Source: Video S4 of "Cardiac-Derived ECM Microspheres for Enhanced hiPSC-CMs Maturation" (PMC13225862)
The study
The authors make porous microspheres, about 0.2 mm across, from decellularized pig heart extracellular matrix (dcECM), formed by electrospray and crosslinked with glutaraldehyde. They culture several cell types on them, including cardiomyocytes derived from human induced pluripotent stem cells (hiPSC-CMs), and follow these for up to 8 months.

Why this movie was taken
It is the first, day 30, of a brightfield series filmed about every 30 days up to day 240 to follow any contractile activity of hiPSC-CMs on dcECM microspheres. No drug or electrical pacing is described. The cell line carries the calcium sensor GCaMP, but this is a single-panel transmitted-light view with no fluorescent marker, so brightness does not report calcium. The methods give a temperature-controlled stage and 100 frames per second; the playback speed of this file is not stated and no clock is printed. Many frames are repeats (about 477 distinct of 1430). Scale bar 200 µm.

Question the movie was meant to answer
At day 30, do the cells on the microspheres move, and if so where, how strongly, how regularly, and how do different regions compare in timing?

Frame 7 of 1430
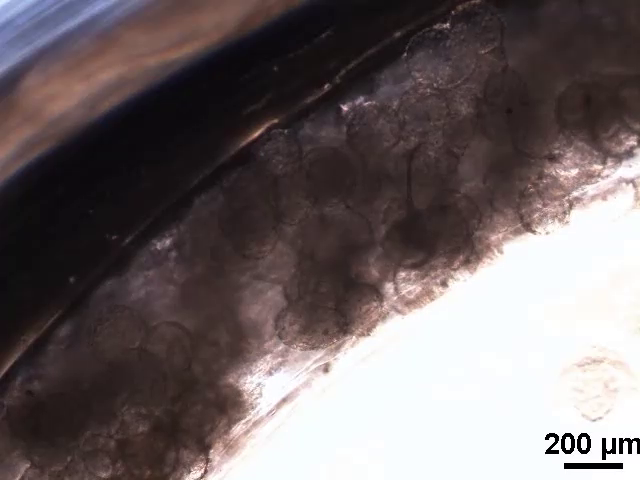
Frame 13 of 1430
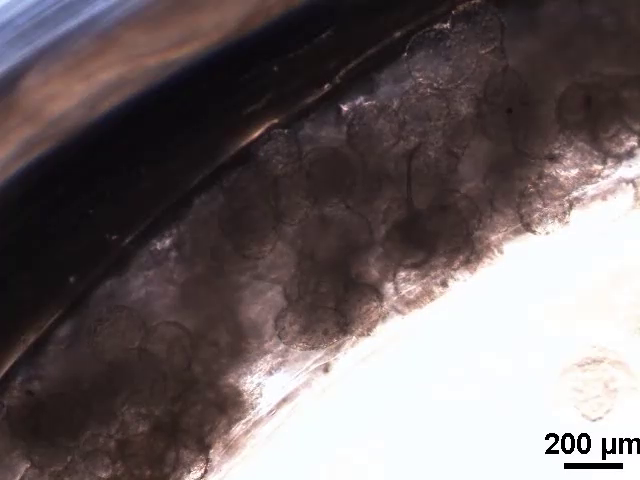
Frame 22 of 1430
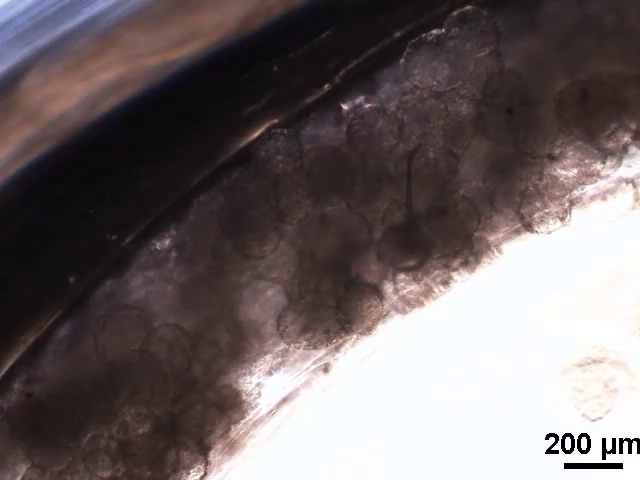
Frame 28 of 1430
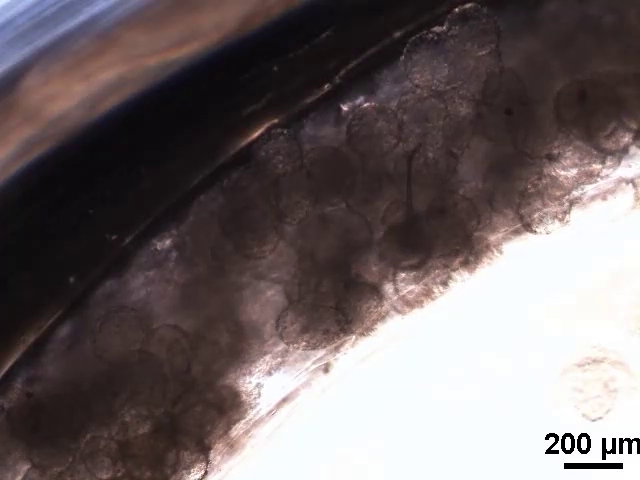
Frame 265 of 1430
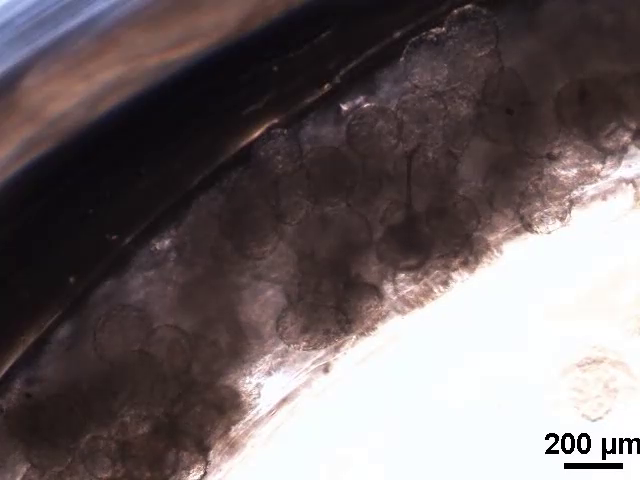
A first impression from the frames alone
Four single missing beats fall on an unbroken hidden clock. Seen: contractions start near frames 20, 50, 103, 155, 204 and 259, then every 24-29 frames (mean 26.6). If exactly one beat is missing in each of the four long gaps, frames 20-259 hold nine periods of 26.6 frames, the same as the later mean. Every early beat then lies within about 3-4 frames, roughly one distinct picture, of that grid. The beats before the episode are also closely spaced (20 to 50, plus one already relaxing at frame 1), so this is a bracketed episode of alternate dropped beats and not a slow start. Inference: a pacemaker probably kept its phase while every second impulse failed to leave it or failed to trigger contraction. A pacemaker that really slowed would have no reason to keep the phase. Because all followed regions fall silent together, a block would have to lie near the source. Missing contraction despite excitation is also possible.

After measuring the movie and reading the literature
Beating briefly halves, then returns to normal
In one movie, lab-grown human heart cells beat for four intervals at about half their usual rate, in all eight regions followed, before returning to normal; the movie cannot show whether a hidden pacemaker kept ticking or the pacemaker itself slowed.

The test that would identify a hidden clock, an electrical or calcium record at the silent times, cannot be made from this brightfield file. What follows concerns one episode in one movie.

The slow episode is real. In 8 of 8 regions the day-30 tissue contracts at frames 20.5, 50.3, 103.4, 154.9, 204.6 and 258.9, then every 26.55 +/- 1.12 frames for 44 intervals. Four intervals average 52.2 frames, 1.96 times normal. A beat already ending at frame 1 and the 20-50 interval make this a bracketed episode. Contractions last the same number of frames during and after it, and relaxation creeps on through each gap, so altered playback is unlikely; only the original 100 fps file could settle this.

No field-wide movement occurs in the silences. Median motion at the predicted missing times is 0.88 of that in other quiet time, against threefold for real beats; a few blocks rise up to 2.5-fold and were not followed up. Slow beats are 0.84-1.0 of normal size, lowest by the wall. Regional order is kept, with slightly longer lags in left and wall regions that sampling cannot resolve. A common source for both rates is therefore inferred, not shown.

The stronger claim, a clock that never stopped, is not established. The nine-period total matches (238.4 against 238.7 +/- 2.7), but it includes a first interval of 29.8 that offsets short gaps. Only 3 of 4 gaps lie inside the range of paired later intervals. Random gaps of 45-60 frames fit a grid as well in 7.6% of draws, and the later beats' grid, carried back, misses the early beats by 1.2-6.1 frames.

Other evidence leans to true rate switching. The paper's day-30 trace of this field alternates repeatedly between wide and close beats; by eye the ratio is about 1.4-1.6. Two pauses in S11 and one in S5 are about 1.5 times usual. Yet the trace has no 44-beat fast run like the movie's, and its rate disagrees with Figure 6B, so the comparison is imperfect. No run of doubled intervals appeared in 5 other movies, of which two could test it well.

The text calls the contractions periodic and rhythmic, and one median rate per video hides the alternation its figure shows. The opened papers, read in passages, report variable or cluster-paced beating but I found no halving episode.

Verdict: observation confirmed, mechanism undecided: rate switching about 0.5, dropped impulses about 0.38. GCaMP imaging at the silent times would decide.

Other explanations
1. Alternate dropped impulses from a continuing source (2:1 exit block or failed capture), ~0.38. For: ratio 1.96, nine-period total within error, abrupt start and end. Against or weak: random gaps of 45-60 frames fit a grid as well in 7.6% of draws, of 40-66 frames in 1.0%; later beats keep no rigid phase over short spans (SD of sums of k intervals 1.12, 1.46, 1.92, 2.34 for k = 1-4, though it falls again to 1.77 at k = 12); pauses in S11 and S5 are not 2 x.
2. Change of pacemaker site or slower conduction, ~0.07: order unchanged, but the small lag increases above and a source outside the field are not excluded.
3. Excitation without contraction, <0.05: no field-wide motion at missed times; voltage and calcium are unseen.
4. Playback, splice or frozen frames, <0.05: constant beat width and continuous creep argue against it; original timestamps are not available.

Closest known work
Nearest opened: PMC13225862 (source), whose Figure 6A plots recurrent slow/fast bouts in this field without comment. Left as new: only the near-two ratio of one four-gap episode in the movie, which the figure's own ratio does not support.
PMC8178324 (opened, passages): stem-cell and mouse cardiomyocyte clusters synchronise to slower beats and show interval fluctuation. Same: a cluster beats as one at a changeable rate. Differs: no abrupt reversible halving in the passages read.
PMC6773847 (opened by search words): beat-rate variability of human ES/iPS cardiomyocytes under antiarrhythmic drugs; no exit block or integer gaps found with my words.
PMC8802108 (opened by search words): two arrhythmic event types under aminophylline; no doubled or skipped beats found with my words.
PMC10915086 (opened by search words): stem-cell pacemaker cells on arrays; no exit block or pause passage found.
PMC6864514 (opened by search words): engineered pacemaker nodes, source-sink mismatch; no match for 2:1 or exit block.
PMC4452796 (abstract opening only): instability of spontaneous activity in rat monolayers.
Exit block, pauses and irregular beating are established in cardiac electrophysiology (established knowledge, not tested here). None of these papers was read in full.

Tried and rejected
Weak local movement at the predicted missed times: 8 of the unsaturated blocks had 1.8-2.5 x quiet motion and one exceeded threshold in all four gaps, one in three, two in two, of ~950; a separate projection gave single-block excursions up to 0.20 of a beat (SD 0.03), where keyframes were not masked. None was followed up, so a small local event is not excluded. In S8 a sphere at the right edge moves between main beats, so local motion can be seen in this kind of movie, though with a different measure.
Altered activation at slow beats: apparent lags of 1.4-1.8 frames mostly disappear on phase matching; a residue of mostly 0.1-0.5 frame remains unresolved.
S6 doubled intervals not accepted (possible missed detections). The first block-ratio calculation gave NaN and was redone. Frame rate could not be fixed.

